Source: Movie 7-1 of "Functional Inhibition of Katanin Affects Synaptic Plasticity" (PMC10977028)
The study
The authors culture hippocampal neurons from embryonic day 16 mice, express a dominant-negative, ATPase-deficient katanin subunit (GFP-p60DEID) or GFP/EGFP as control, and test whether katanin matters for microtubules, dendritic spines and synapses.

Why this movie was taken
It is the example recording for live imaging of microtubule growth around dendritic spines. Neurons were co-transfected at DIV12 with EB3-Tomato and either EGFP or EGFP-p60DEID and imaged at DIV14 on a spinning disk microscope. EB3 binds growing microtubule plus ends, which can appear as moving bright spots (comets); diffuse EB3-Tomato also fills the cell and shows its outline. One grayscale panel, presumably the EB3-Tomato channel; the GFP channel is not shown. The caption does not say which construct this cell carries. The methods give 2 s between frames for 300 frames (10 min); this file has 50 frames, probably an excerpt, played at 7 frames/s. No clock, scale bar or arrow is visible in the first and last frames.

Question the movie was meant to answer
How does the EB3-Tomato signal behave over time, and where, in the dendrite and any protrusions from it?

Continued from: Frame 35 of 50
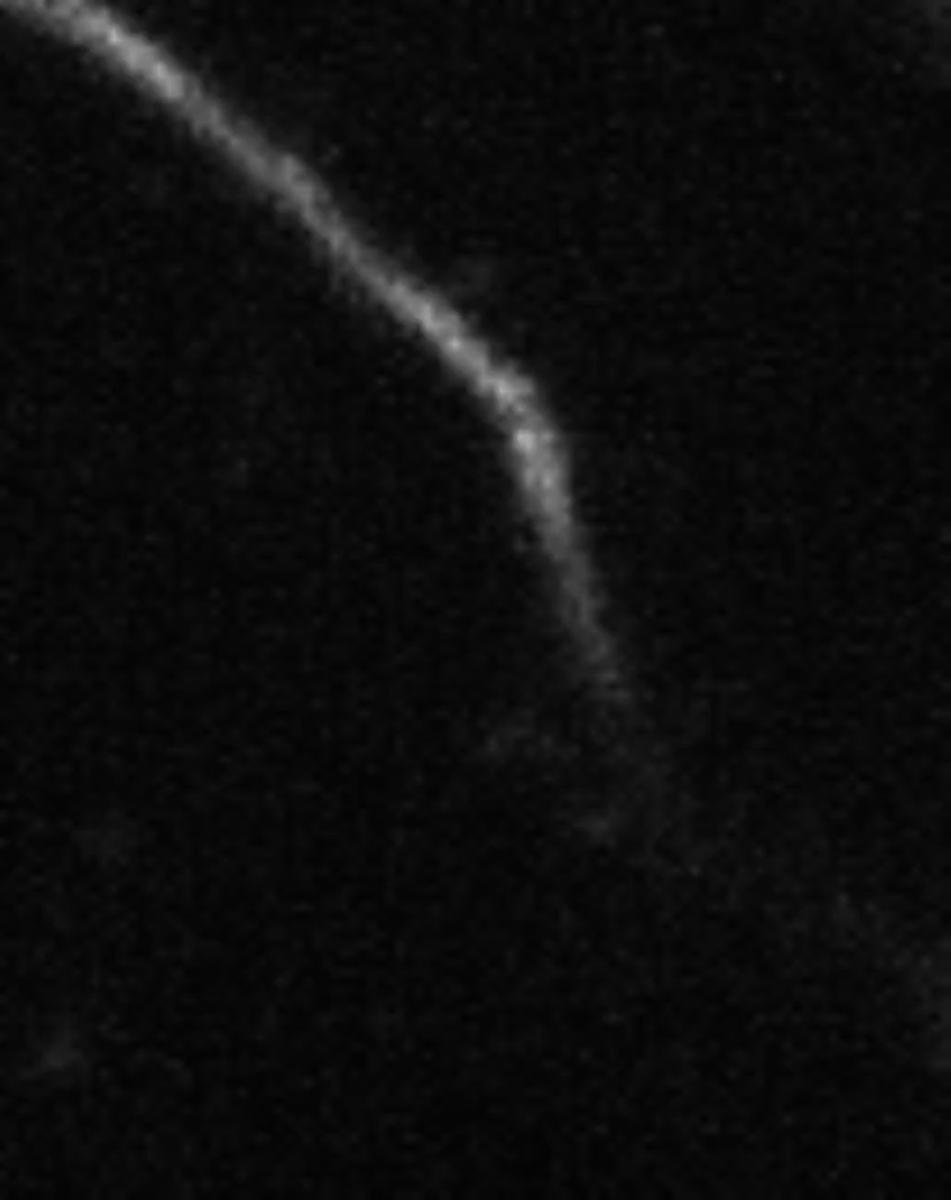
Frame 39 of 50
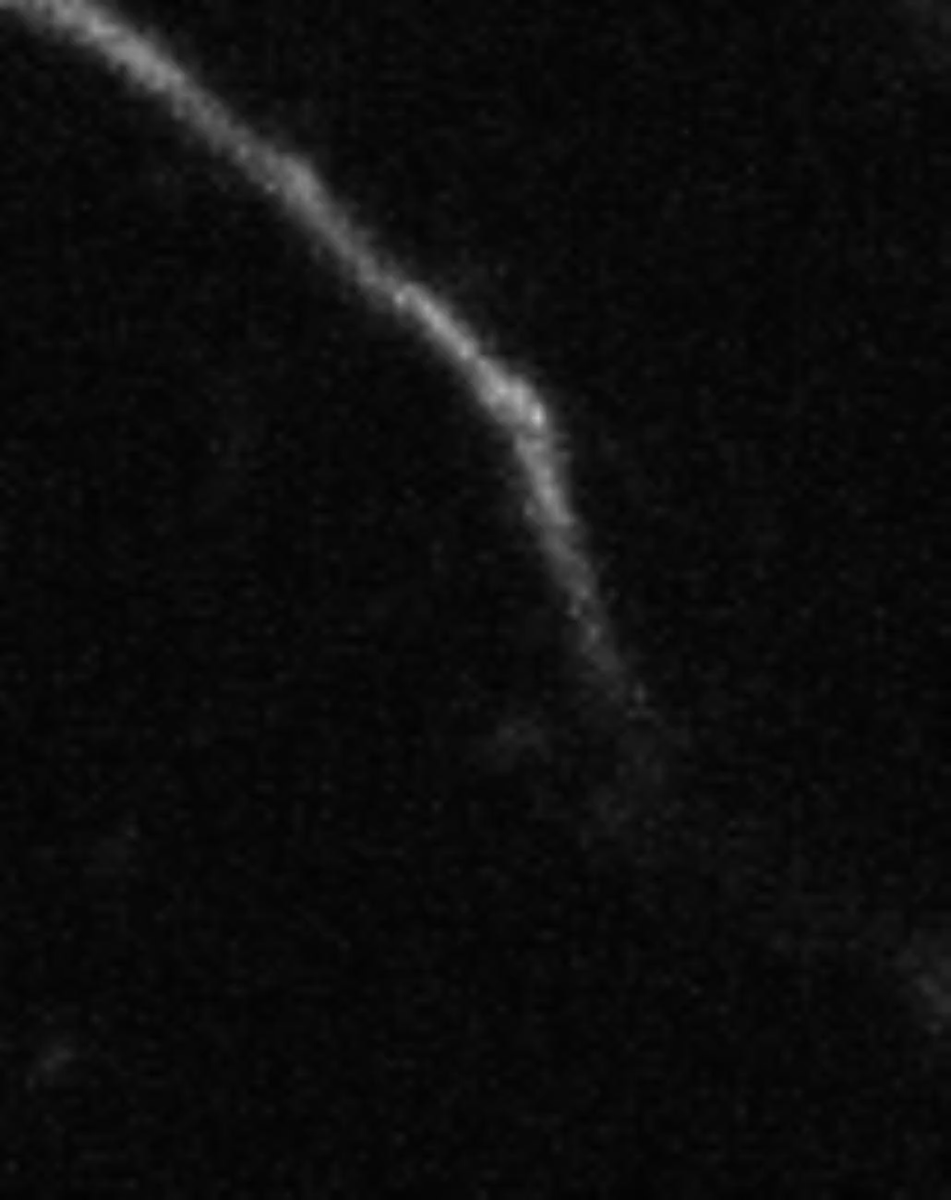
The microtubule end growing back from past the bend enters the bend, where growing ends probably overlap. Its EB3 spot is fainter but still advances at the same pace in frames 36 and 37, so it had not stopped on reaching the corner. EB3 then fills a broad patch around the bend in frame 38 and appears in frame 39 as extra signal both at the outer corner and just before it. One explanation is that the returning end meets a weak end arriving from the wisp's side, so the two cannot be separated for about two frames; a brief pause of the returning end would look similar.

The corner sharpens in frames 38 and 39, as it did before the earlier stub. A stiff microtubule may again be pressing on the membrane, but shaft bending or a local swelling holding soluble EB3-Tomato explains it equally well. No EB3 can be followed into a protrusion.

Well back in the shaft, a small shoulder reappears near its earlier position, either as a local shape change or around a stalled end. The wisp nearly disappears by frame 39, without visible entry.

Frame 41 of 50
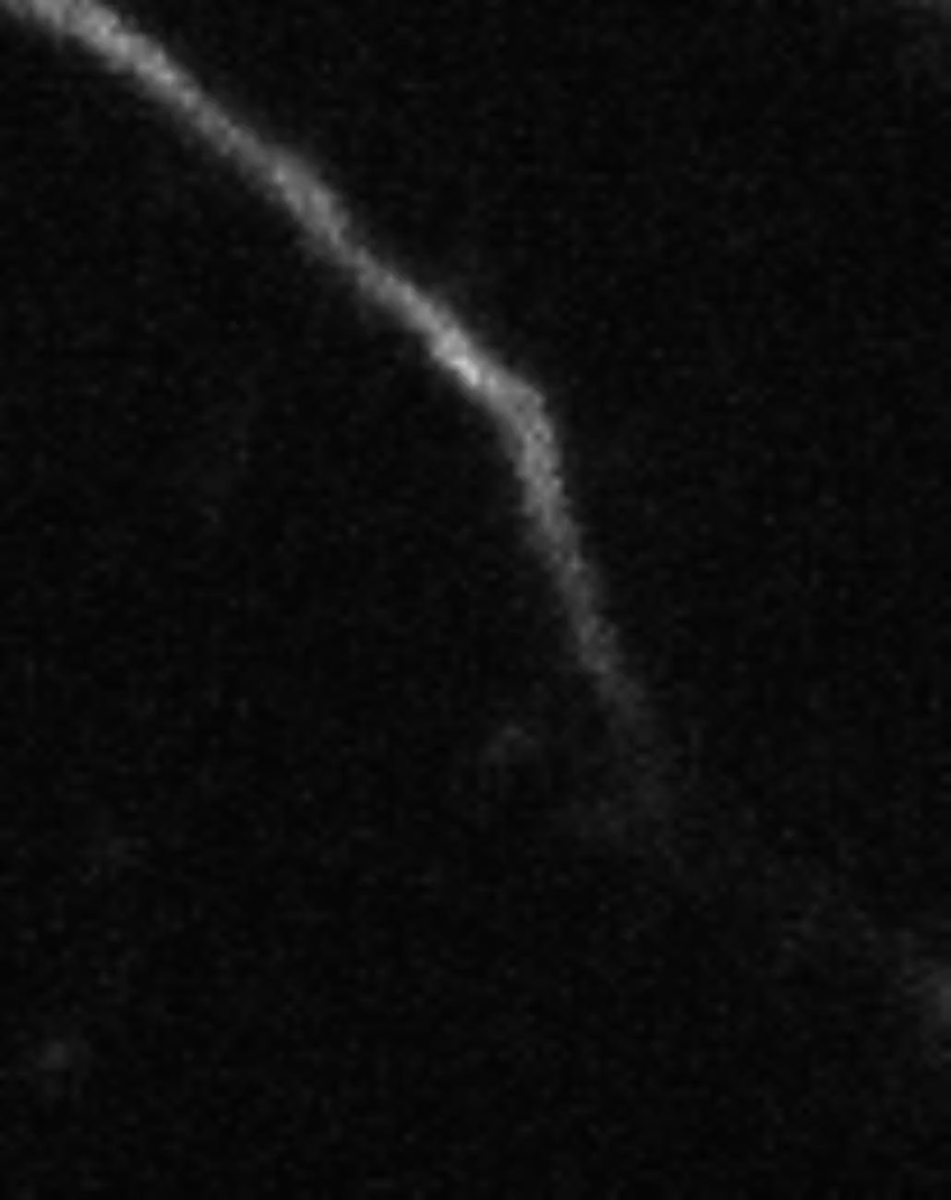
A microtubule end is probably emerging from the bend and growing away from it, on the path of the earlier returning comet. The corner patch disperses by frame 40, when a compact EB3 spot stands out a short way back from the bend; in frame 41 it is broader and slightly further back. These positions lie close to where the returning end would be if it had crossed the bend at nearly its earlier pace. The crowded frames 38 and 39 still prevent certainty that it is the same microtubule.

The outer corner rounds in frame 40 and is angular again in frame 41 with little extra EB3 and no stub. That weakens the idea of a growing microtubule pressing there and favours local bending of the shaft, although a non-growing microtubule would be unseen.

Well back in the shaft, EB3 still fills the shoulder, which lengthens slightly toward the bend without releasing a distinct comet. The wisp remains barely detectable, with no visible entry.

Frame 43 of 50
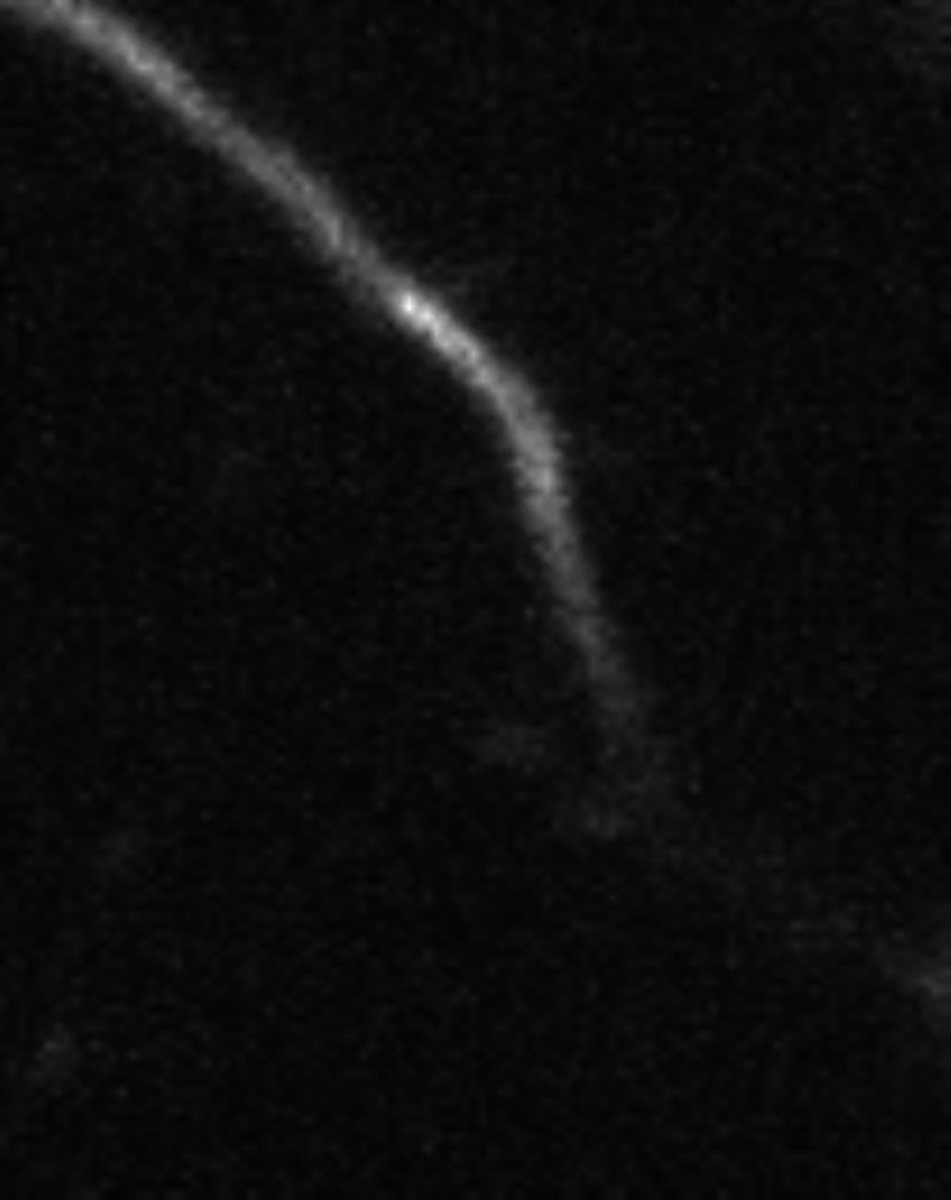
A microtubule in the shaft just before the bend is growing away from it, as the position at frame 41 suggested. The compact EB3 spot takes two similar steps back along the dendrite in frames 42 and 43. It sharpens at its leading side and trails weaker EB3 toward the bend, as expected when EB3 binds new lattice at the tip and leaves the maturing lattice behind it. The shaft moves much less, so bending alone does not explain the advance. The path continues that of the returning comet through the bend, so one microtubule growing through it is the simplest reading. The end is now faster than before the bend, however, so it either sped up or is a second end with the same polarity.

By frame 43 the end reaches the base of the wisp, which is faintly visible again, but EB3 stays in the shaft. Meeting a protrusion's base therefore has not yet produced visible entry.

The dendrite also relaxes into a smooth curve, losing both its angular corner and the shoulder further back. Past the bend, a weaker EB3 patch shows no clear advance.

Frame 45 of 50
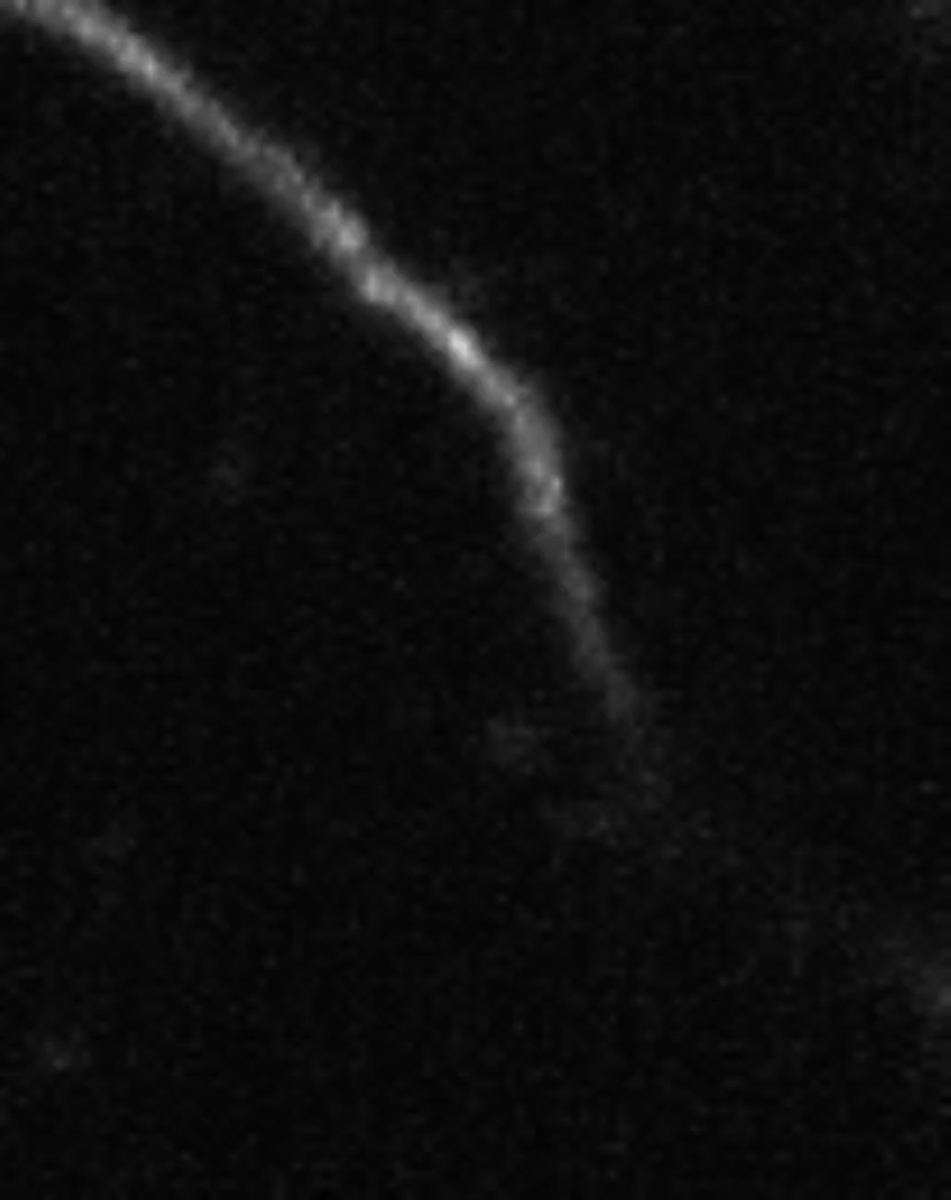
Two oppositely directed microtubule ends are now approaching each other behind the wisp. The end that reached the wisp's base keeps growing away from the bend and lies past the base in frames 44 and 45, dimmer than at frame 43. Further back, a separate EB3 patch appears in frame 44 and steps toward the bend in frame 45. Both spots are present together, so the patch is not the first end after a longer step. It lies on a shoulder formed as the dendrite buckles, so a moving swelling that carries soluble EB3-Tomato is an alternative to a growing end.

Between the wisp and the bend, another compact EB3 spot is the brightest in frame 45. A shrinking end loses EB3, so this cannot be the earlier comet reversing; it is probably a different end, although its direction needs further frames. Three spots in this stretch of shaft show how a crowded bundle can hide single ends.

The wisp remains dim with no EB3 crossing its base, although an end has just grown past it in the shaft. The patch past the bend hardly advances.

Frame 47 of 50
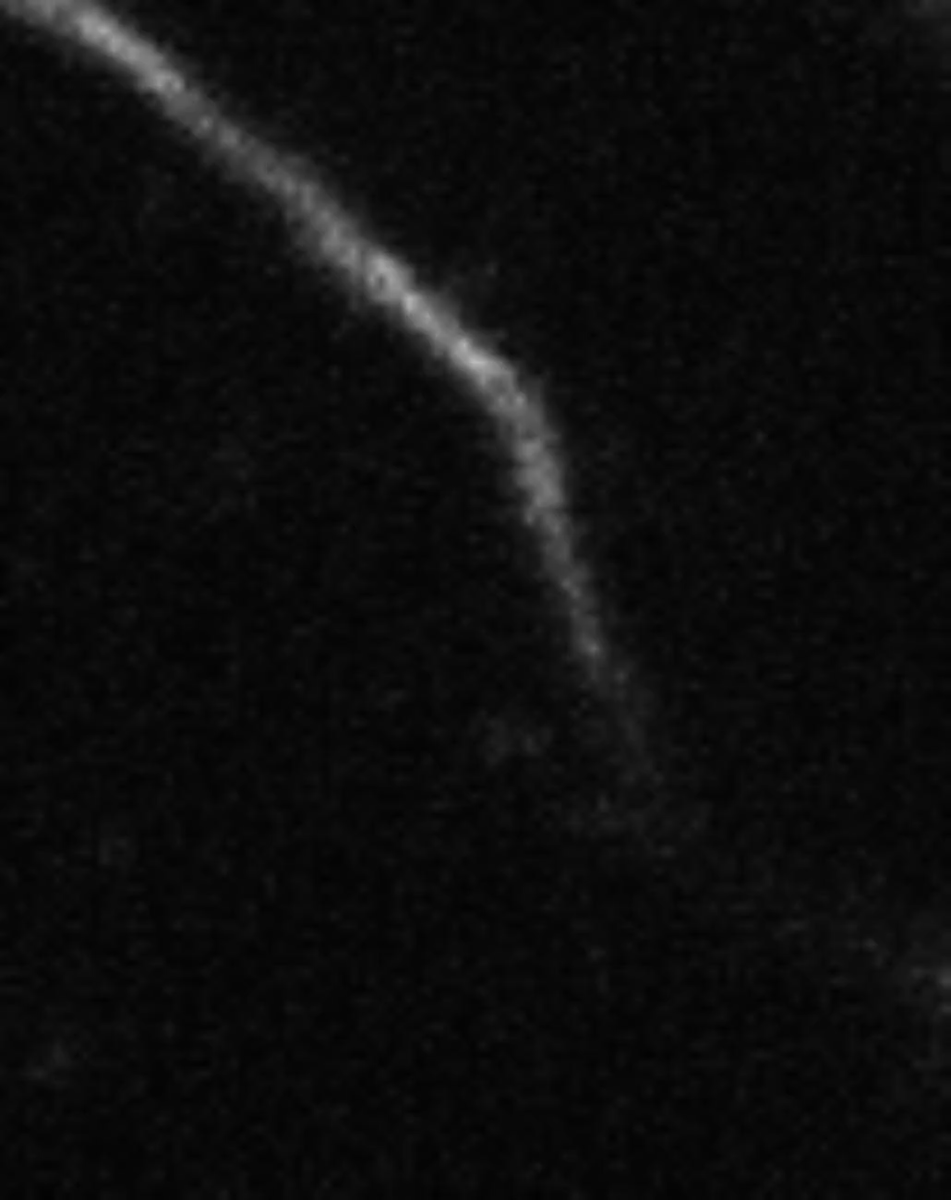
The two approaching microtubule ends meet behind the wisp and their EB3 merges, after which the one growing toward the bend is the clearer. The patch further back keeps advancing in frames 46 and 47 by about half a shaft width per frame, the pace of the earlier comets, while the end coming from the bend can no longer be separated from it. Growing plus ends on neighbouring microtubules can pass in this way, but the merged signal cannot show whether the outgoing end grew on or stopped. The buckle straightens by frame 46 while the EB3 patch persists and moves, so soluble EB3-Tomato pooled in a fixed shoulder is a weaker explanation; a moving organelle or swelling remains possible.

Nearer the bend, the spot first bright at frame 45 lies further toward the bend in frame 46, then hardly moves and is drawn out in frame 47. A slow end would fit, but so would overlapping ends changing brightness.

The wisp appears as a thin sideways process in frame 46 and fades in frame 47. No EB3 spot crosses its base, so a filopodium or spine moving or changing focus remains the simpler reading.

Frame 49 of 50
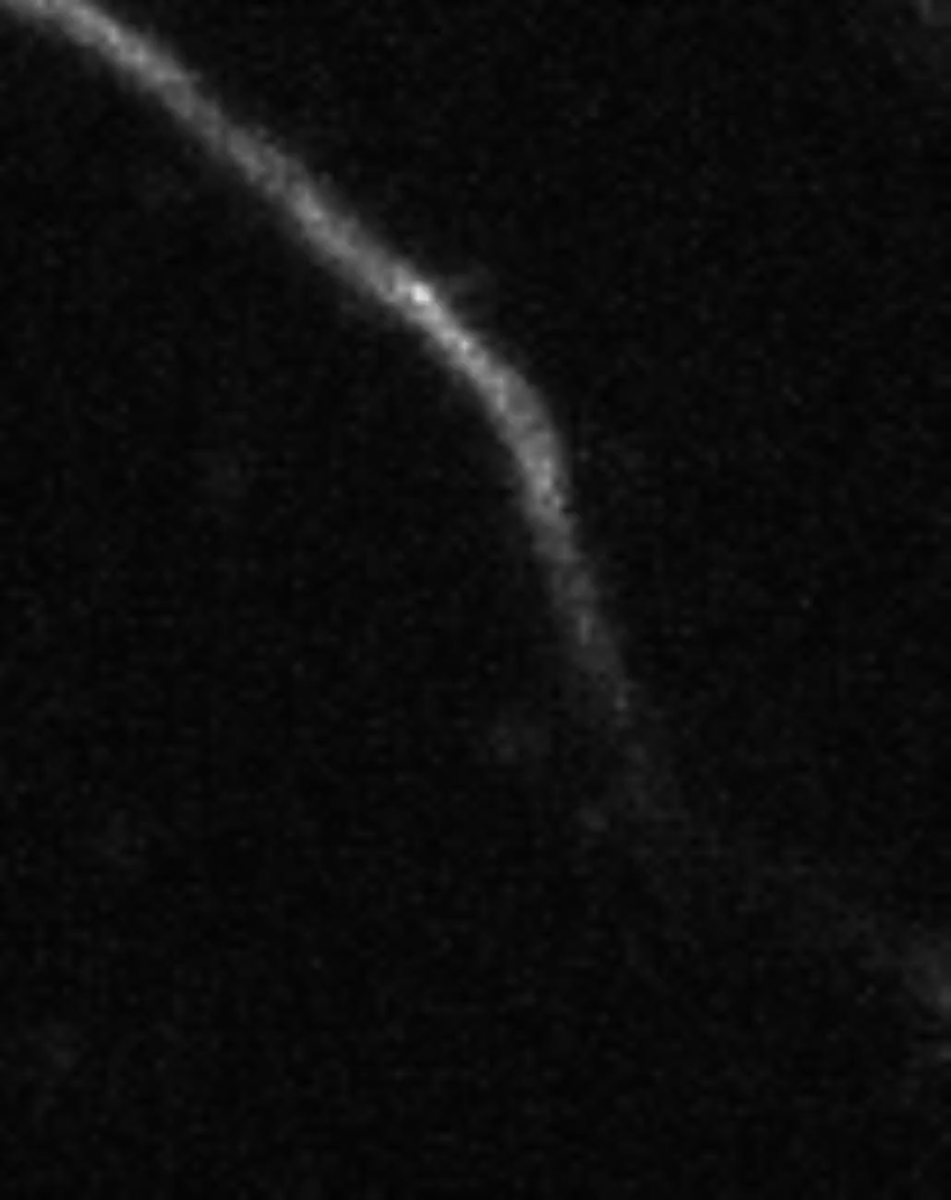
The EB3 patch behind the wisp continues as a microtubule end growing toward the bend. It tightens into a compact spot and moves on in two steps, the second smaller, while the adjacent shaft stays nearly in line. Followed from frame 44, its average pace matches the clear comet of frames 18 to 25, which favours a growing plus end over static EB3 on crowded microtubules. Overlapping ends in a dense bundle, or a swelling moving along the shaft, could still contribute.

By frame 49 the spot lies beside the wisp's base. The wisp is visible again as a short sideways process, but EB3 stays concentrated in the shaft, so this is another approach without visible entry.

Nearer the bend, the drawn-out spot moves forward in frame 48 and has dispersed by frame 49. That end may have stopped growing and released EB3, or blended into the bundle. The bend rounds without forming a stub, and EB3 past it shows no sustained travel.

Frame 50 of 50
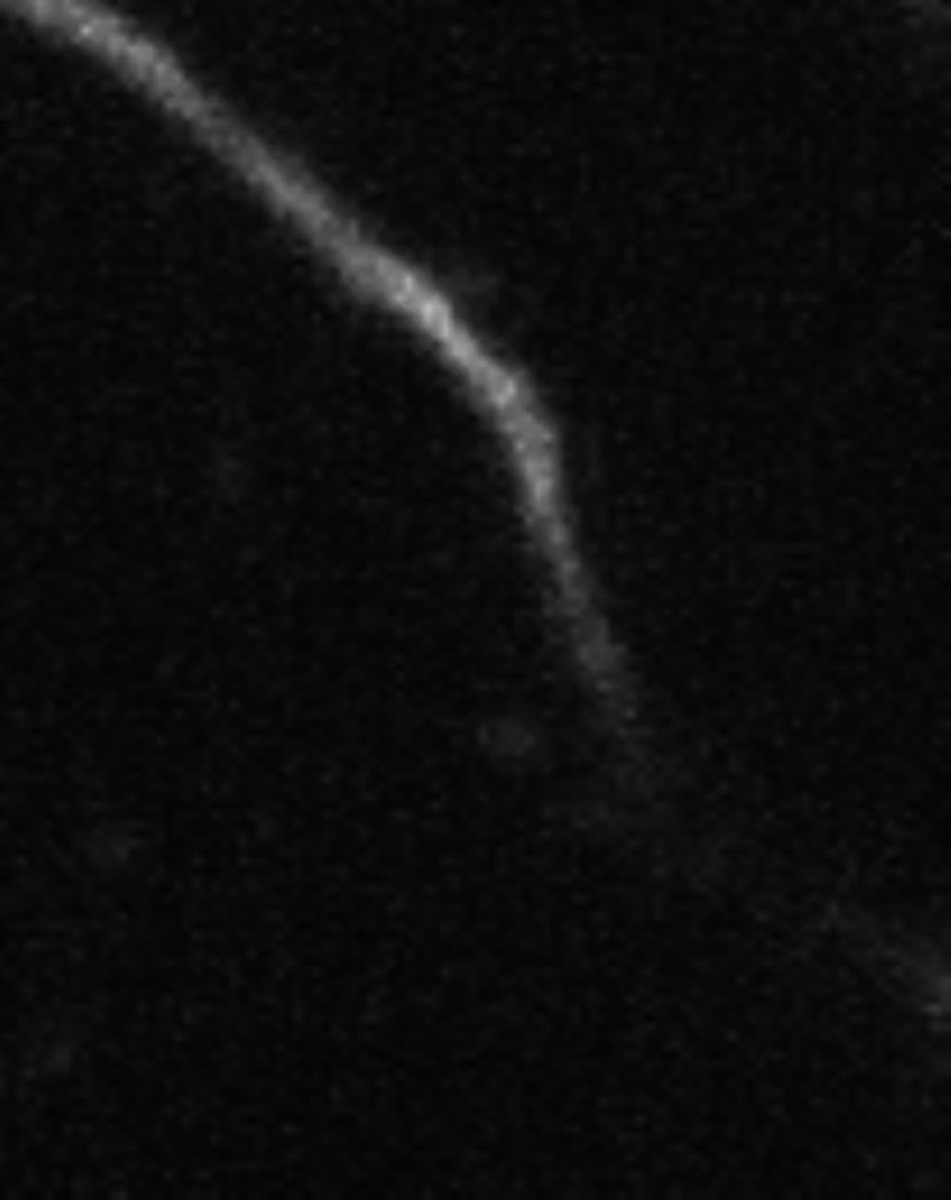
The microtubule end beside the wisp advances slightly again as its EB3 weakens and spreads into a streak along the shaft. Its foremost part is nearer the bend, which fits continued growth past the wisp's base, but EB3 leaving a slowing end or several overlapping ends could look similar. Another EB3 patch stands out just before the bend, where the slow end of frames 45 to 48 would now be; after its loss in frame 49 this is only a candidate for the same end. The shaft becomes slightly angular at the bend and thicker behind the wisp, resembling the earlier reversible shape changes. The wisp stays dim, with no EB3 crossing its base.

Across the excerpt, EB3 mostly stays in the shaft, where several ends advance toward the bend and at least one grows away from it, so the bundle is probably of mixed polarity. The sequence at the bend in frames 7 to 14 is the only plausible protrusion entry, probably a growing end entering a pre-existing protrusion, though soluble EB3-Tomato cannot be excluded. This single cell of unknown construct cannot show what katanin does.

